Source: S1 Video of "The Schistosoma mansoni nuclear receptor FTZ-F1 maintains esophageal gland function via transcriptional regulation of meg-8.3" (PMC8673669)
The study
The authors use RNA interference (dsRNA treatment) to knock down nuclear receptors one by one in adult Schistosoma mansoni, a parasitic flatworm, kept in culture outside the host, and look for effects on the worms. One receptor is SmFTZ-F1, a predicted DNA-binding transcription factor.

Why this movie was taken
It documents live whole worms at day 20 of RNAi, in a control group and a Smftz-f1(RNAi) group. The adults were obtained 6–7 weeks after infection, and the RNAi screen used male and female worm pairs. The images are greyscale transmitted light, with no fluorescent marker. The file appears to show the groups one after the other, probably control first and Smftz-f1(RNAi) last, as in the caption; the exact switch point is unsure, and a faint label in the last frame is not clearly readable. Frame interval, playback speed and scale are not stated. The file has 886 frames.

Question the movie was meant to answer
At day 20, do Smftz-f1(RNAi) worms differ from control worms in appearance or behaviour in culture, and if so, how?

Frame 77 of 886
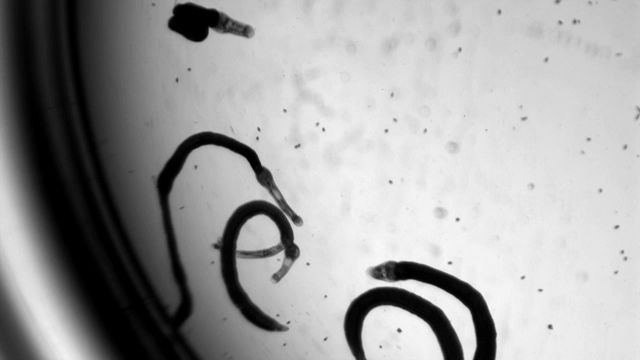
These are adult *Schistosoma mansoni*, blood flukes that normally live in mesenteric veins, here kept alive in a dish. The broader male folds his body into a gynecophoral canal that holds the slender female, and this contact sustains her sexual maturity and egg laying. An oral sucker surrounds the mouth and a ventral sucker grips the vessel wall, while body-wall muscle under nervous control drives movement. A syncytial tegument, renewed by stem-cell progeny, forms the living surface, and a blind gut digests blood.

The experiment asks whether losing SmFTZ-F1, a predicted transcription factor, changes this physiology after 20 days. Because knockdown acts through gene expression, and existing proteins and cells must run down, any effect would probably emerge slowly.

The worms shown, probably controls, look intact: their long bodies are smoothly curved, with one tightly coiled, and narrow, translucent heads extend from dense trunks that block light through thickness and perhaps gut pigment. A thin, pale process crossing beneath one curled worm may be part of a paired female, though overlap leaves this uncertain. The scattered small oval particles are probably eggs, which would indicate laying in culture. One frame cannot establish motility or sucker attachment.

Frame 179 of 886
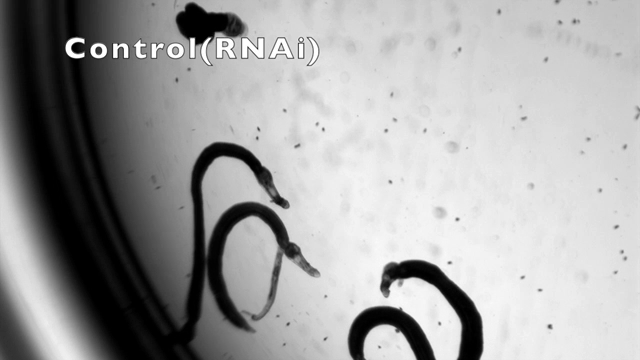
The label now identifies these as control worms, and after 20 days their muscles and the nerves driving them still produce coordinated movement. The worm nearest the dish wall passes a thickened zone tailward along his trunk, almost twice as wide as the stretched region behind it, and the trunk it leaves becomes slimmer. This looks like a peristaltic wave, probably local shortening by longitudinal muscle that squeezes nearly incompressible tissue outward, with circular muscle narrowing it again. Meanwhile he pulls his long, thin head into a short, hooked stub, then extends it again, and his tail swings away from the wall and back. The tightly coiled worm first lengthens its head, then shortens it, and its neighbours bend theirs.

The pale process sweeps independently of the curled male, pivoting near his ventral sucker. This strengthens its reading as a paired female's front end, and the small projection near her curved tip may be her ventral sucker. The male keeps his curve, so the pair stays together while both move. Heads cross neighbouring bodies only briefly, which does not show sucker attachment.

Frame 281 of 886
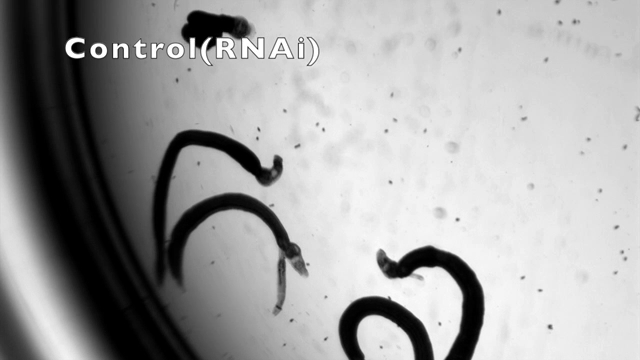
The control worms keep generating varied movement, with front ends and trunks working partly independently. The male beside the dish wall repeats a whole probing cycle: twice he stretches his head to a thin rod, then retracts it and hooks it upward, while his trunk bends more sharply and draws his tail forward. The oval particles stay where they were, so muscle rather than fluid drift moves the worms. Such stretching and probing would probably help a fluke explore and crawl along a vein.

The paired male opens his curve, closes it, then opens it wider. Meanwhile the presumed female straightens and reaches outward, then shortens and thickens, still emerging beside the base of his head. Each partner apparently controls its own muscles without breaking the pairing. The dark streak inside her is probably gut containing digested-blood pigment. Her supposed ventral sucker is less certain now: the straightened tip shows only a pale end beyond a dark band. A small pale projection behind the neighbouring male's head base grows into a slender process, then shortens slightly. It lies where the first female leaves her male's canal, so it is probably a second paired female's tip rather than a sucker.

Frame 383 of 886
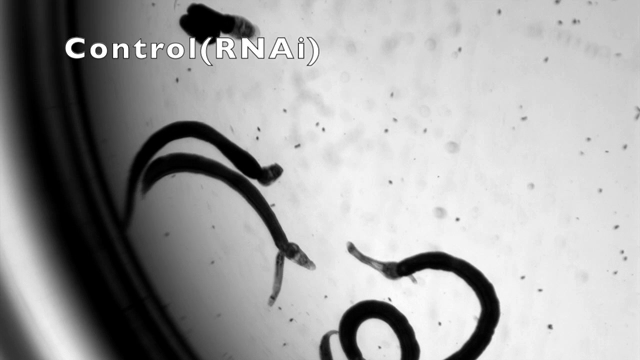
The control worms appear to be gripping the dish with their suckers while the rest of the body moves. The paired male swings his tail outward and opens his curve, yet the base of his head shifts by no more than about a fifth of his body width. The wall-side male lengthens his head, shortens it again and keeps it short as his trunk flattens into a rounder arch and his tail slides along the wall, and his head base also holds its place. The ventral sucker lies at this level, and the rounded bulge there on the paired male is probably it. In other cultures, males usually stay attached to the plate by this sucker (PMC4055629). Attachment would give trunk muscle a fixed point to pull against, as on a vein wall, though slow movement without gripping could look similar.

The presumed female hooks only her tip sideways, then straightens, so she has fine local muscle control while remaining paired. The right-hand male extends his head and keeps it long. The small process at his head base travels with it and changes length again, as a second female's tip would. The thin process emerging beside the coiled worm remains unidentified.

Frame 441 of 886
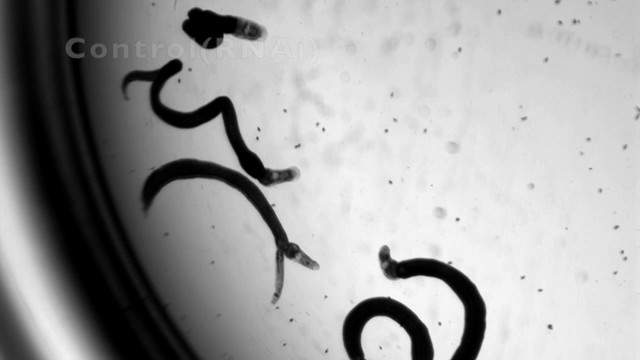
The wall-side control male makes the most vigorous movement so far, showing strong, regionally controlled body-wall muscle. He peels his tail off the wall, curls it inward, then swings it rapidly over to the other side. His arch breaks into sharp bends of opposite direction, and his rear folds back on itself before movement slows. Longitudinal muscle is probably shortening on one flank in some regions and the other flank elsewhere, under local nervous control. His head base shifts little through this swing, which strengthens the sucker-anchor reading, while his head extends only late.

The right-hand male extends his head, then shortens and hooks it as his trunk draws inward. The slender process at his head base shortens step by step to a nub and is then hidden, so the probable second female has most likely withdrawn into his canal. The process beside the coiled body has left view. The tightly coiled worm stretches its head to its longest yet, then shortens it. The first pair stays joined and comparatively quiet, so activity varies among healthy-looking controls, an important baseline for judging the knockdown.

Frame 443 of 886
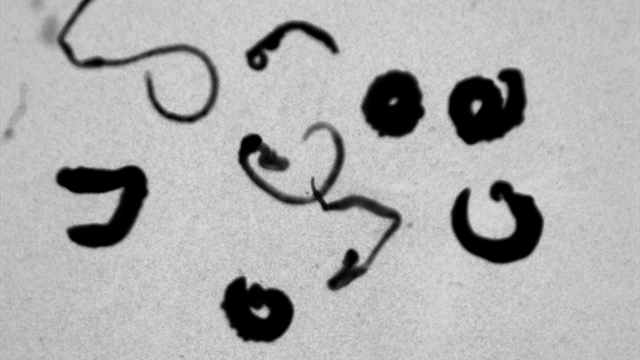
The movie cuts to different animals, probably the Smftz-f1(RNAi) group, though no label is readable here; this is not a transformation of the controls. These worms hold strongly contracted postures. Several thick bodies, probably males, are wound into tight rings or bent into squat hooks, and none extends the long, translucent head seen in controls. Sustained longitudinal-muscle shortening, stronger on the inner flank, could produce such curls, but one frame cannot separate it from a passing contraction or show whether anything still moves.

The slender worms, probably females, lie outside any male's canal, some sharply kinked, so pairing appears to have been lost. Some coiled males have lumpy margins, which could mean damaged tegument or just folding of a shortened body wall. SmFTZ-F1 loss might disturb tegument, muscle or gut through genes it controls, but the image does not say which. Egg-like particles are nearly absent, suggesting reduced laying, though a medium change or different magnification could also explain this.

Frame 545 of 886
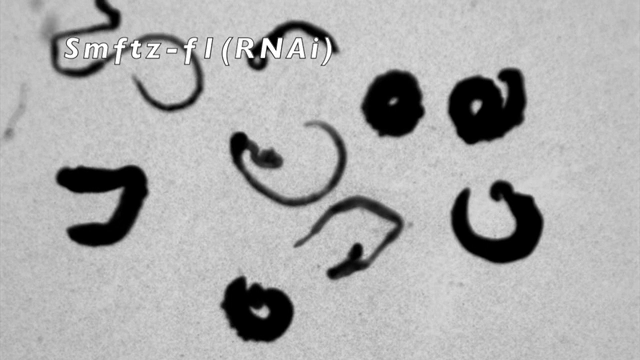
The label confirms these are Smftz-f1(RNAi) worms, and at least some are alive but move far less than controls. The thick, presumed males keep the same rings and hooks throughout, with no head extension or change of curl. Four show no detectable movement, but the squat hook away from the other males rocks its free arms back and forth by a small fraction of its body width. The other males and the debris stay put, so this is probably feeble muscle activity, although passive rocking cannot be ruled out. A contracted posture therefore need not mean death. Sustained muscle contraction or failing nerve control could produce it, and death remains possible for the four still males. In other work, inhibiting protein kinase C caused persistent coiling, unpairing and loss of sucker grip (PMC4055629), so disturbed muscle signalling is a plausible route.

The slender, presumed females still bend. One first opens its loop slightly; its neighbour then unhooks a thin tip from across it and swings the tip away fairly quickly, while a third folds sharply later. A crumpled, lumpy end on the first worm barely changes shape, so damage or local contraction there is possible. Females may be less affected, but their movement does not restore pairing.

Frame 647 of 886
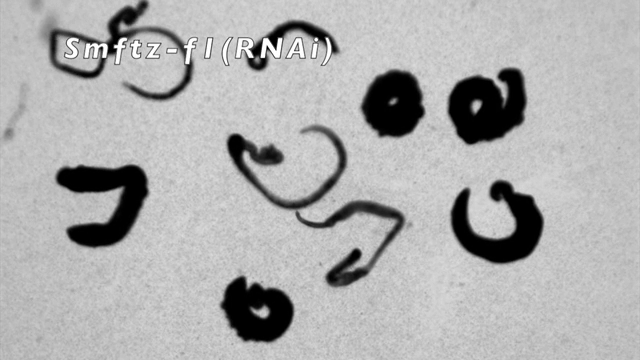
The Smftz-f1(RNAi) presumed females still generate local bends, while the males keep their contracted postures. The kinked female keeps her thin end straight at first, then hooks it toward her neighbour fairly quickly and holds it there. The folded limb at her opposite end lengthens and opens a little, draws short and thick again, then opens further, so this region contracts and relaxes repeatedly. Her sharp mid-body corner hardly changes, so nerve and muscle still work in some regions while others stay fixed. The looped female only deepens her curve slightly, and her crumpled end persists, which favours lasting damage or contraction over a passing twitch.

Beside the label, a slender body, or two overlapping ones, narrows its angular loop to a point and then reopens it, with a knotted end drawn tight. Another slender worm nearby shows no clear movement, so females are not uniformly spared.

Four males stay completely still, which strengthens the case for lasting paralysis or death in them, while the squat hook goes on rocking its arms slightly. Because females move in the same dish, acutely toxic medium is a less likely cause. The females bend in place without crawling or re-pairing.

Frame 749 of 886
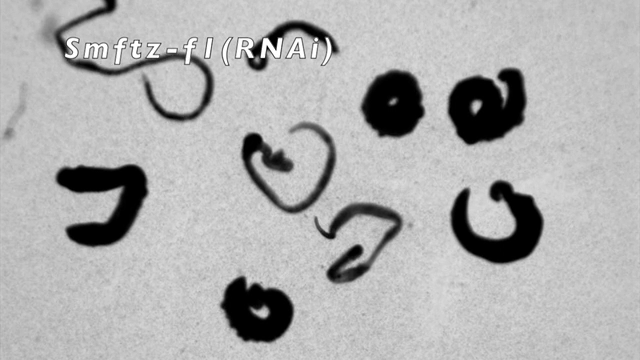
The Smftz-f1(RNAi) presumed females can relax strong bends as well as make them, so part of their neuromuscular system still works, while the males keep the same rings and hooks, with only the squat hook's slight rocking. The slender body beside the label opens its angular loop quickly at first, then slowly flattens it into a shallow wave as its far end curls round more tightly. Unfolded, it reads as one continuous worm, so the earlier idea of two overlapping worms is probably wrong. Its knotted end is no longer visible, through uncoiling or leaving view, so that knot was not clearly permanent damage.

The looped female draws her sides together and sharpens the bend between them. Her crumpled end is carried along and tilts but stays crumpled. The kinked female first swings her thin end away from her neighbour, then brings it back until it reaches that body, and finally holds it sharply bent and drawn clear, keeping her mid-body corner. The other slender worm stays still. Losing SmFTZ-F1 thus probably impairs males more severely, though how is not visible, and no worm re-pairs.

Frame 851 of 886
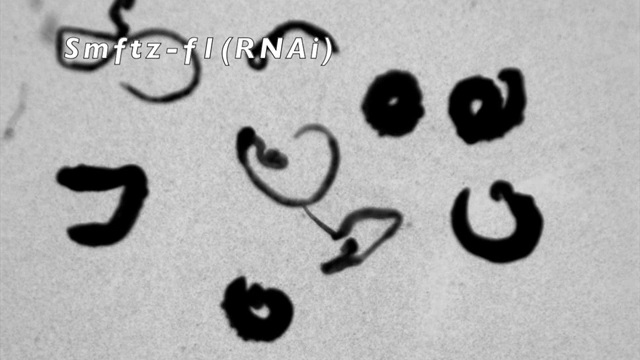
The Smftz-f1(RNAi) presumed females still switch regions of muscle between contraction and relaxation, while every male keeps his ring or hook. The kinked female unbends her thin, probably front end toward the looped female, then holds it nearly straight, ending against or beneath her neighbour's body. Overlap cannot show whether a sucker grips. Her folded opposite end draws into a shorter, thicker stub, probably by longitudinal shortening, as it has done before, yet her mid-body corner persists.

The worm beside the label first opens its curled end, then refolds its shallow wave into a squared loop late on. A tightly zigzagged stretch is visible again, so the earlier "knot" is better read as a region that still contracts, or had left view, than as one that had recovered. The looped female rounds out her sharp bend, though her crumpled end stays crumpled.

Such local flexing shows surviving neuromuscular function, but no female crawls or re-pairs. The squat hooked male makes his widest rocking yet, about a tenth of his body width, so he is probably alive but nearly paralysed. The other four males stay still, and this movie cannot separate paralysis from death in them.

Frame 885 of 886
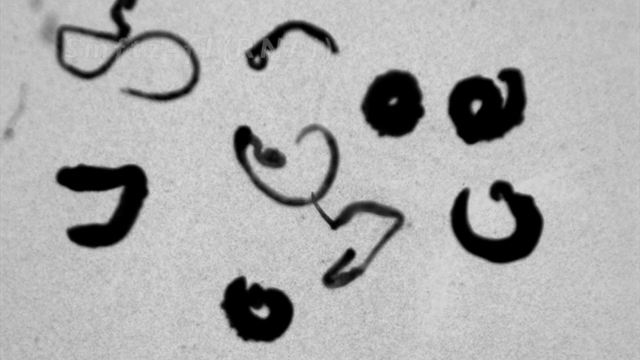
The kinked Smftz-f1(RNAi) female relaxes and lengthens her contracted end, so its shortening was reversible muscle action rather than fixed damage. The thick stub slowly draws out into a longer, thinner limb as her fold opens, as expected when nearly incompressible tissue lengthens. Her mid-body corner persists. Her thin end soon advances until its tip shows beyond her neighbour's body, so it crosses that body rather than ending at it, and nothing indicates sucker attachment.

The worm near the label rounds out its squared loop, while the looped female barely shifts and keeps her crumpled end. Every presumed male still holds the same ring or hook, and only the squat hook's arms shift slightly.

The movie therefore answers its question: at day 20, controls move vigorously, whereas knockdown males are contracted, four without detectable movement and one only rocking feebly, and unpaired females bend only in place. SmFTZ-F1 probably sustains genes needed for adult health, but the failing tissue, whether muscle, nerve, tegument or a digestive gland with secondary decline, cannot be identified here.

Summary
Adult schistosomes move by bending, shortening and stretching a muscular, fluid-tight body under nervous control. Suckers provide grip, and the male's canal holds the female. Frame interval is unstated, so times are frame numbers.

In frames 77–441, control males repeatedly extended and retracted their heads, swung their tails and reshaped their trunks. One passed a thickened, peristalsis-like wave tailward (frames 77–121). Two males' head bases stayed almost fixed, probably through ventral-sucker grip. One presumed female flexed independently while staying with her male, and a second probably showed her tip at another male's canal. The fastest whole-body bending came at about frames 397–421.

By frame 443 the movie had cut to Smftz-f1(RNAi) worms. Five thick worms, presumed males, held the same rings or hooks through frame 885, with no head extension. Four showed no detectable movement; the fifth, a squat hook, rocked its arms by up to about a tenth of its body width, roughly every 30 frames. The slender worms, presumed females, lay outside any male. Three bent and relaxed locally, including a folded end that shortened and lengthened repeatedly, while a fourth stayed still. The males' muscle or its control had therefore largely failed, and some may have died contracted, whereas some females kept working muscle and nerve.

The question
Yes, they differ, in both appearance and behaviour, and the movie shows this clearly for these animals. Control worms are long, flexible and active, with one apparent pair and probably a second (frames 77, 269 and 383). Knockdown males are tightly curled and immobile or nearly so, as their almost unchanged outlines in frames 443, 749 and 885 show. Presumed knockdown females are unpaired and kinked, but several still bend.

The movie only partly explains the difference. It shows one dish view per group at day 20, so it gives neither onset nor frequency, cannot separate paralysis from death in the four still males, and does not identify the tissue that needs SmFTZ-F1.

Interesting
1. Four of five presumed males are motionless and the fifth only rocks, while three of four presumed females bend. Males may depend more on SmFTZ-F1, or knockdown may be stronger in them. The rocking worm suggests that a contracted posture can precede death. The difference is clear here, but sex is inferred from shape, and passive rocking is not excluded. Transcript levels, ATP viability and motility could be measured by sex through the time course.

2. Within one female, a mid-body corner persists while both ends bend and relax; another keeps a crumpled end. Muscle, nerve or tegument may fail region by region. I am moderately sure of the pattern, not the cause. Blocking protein kinase C is known to cause coiling, unpairing and sucker detachment (PMC4055629), so signalling to muscle is one candidate. Staining for muscle, neurons, tegument and dying cells, plus drugs that relax muscle, could test this.

3. Egg-like particles are common around controls but nearly absent around knockdown worms, and no knockdown pair is visible. Laying may have stopped, perhaps after unpairing. Confidence is low, because medium changes or magnification could explain it. Daily egg and pair counts, with ovary and vitellaria staining, would show which failed first.

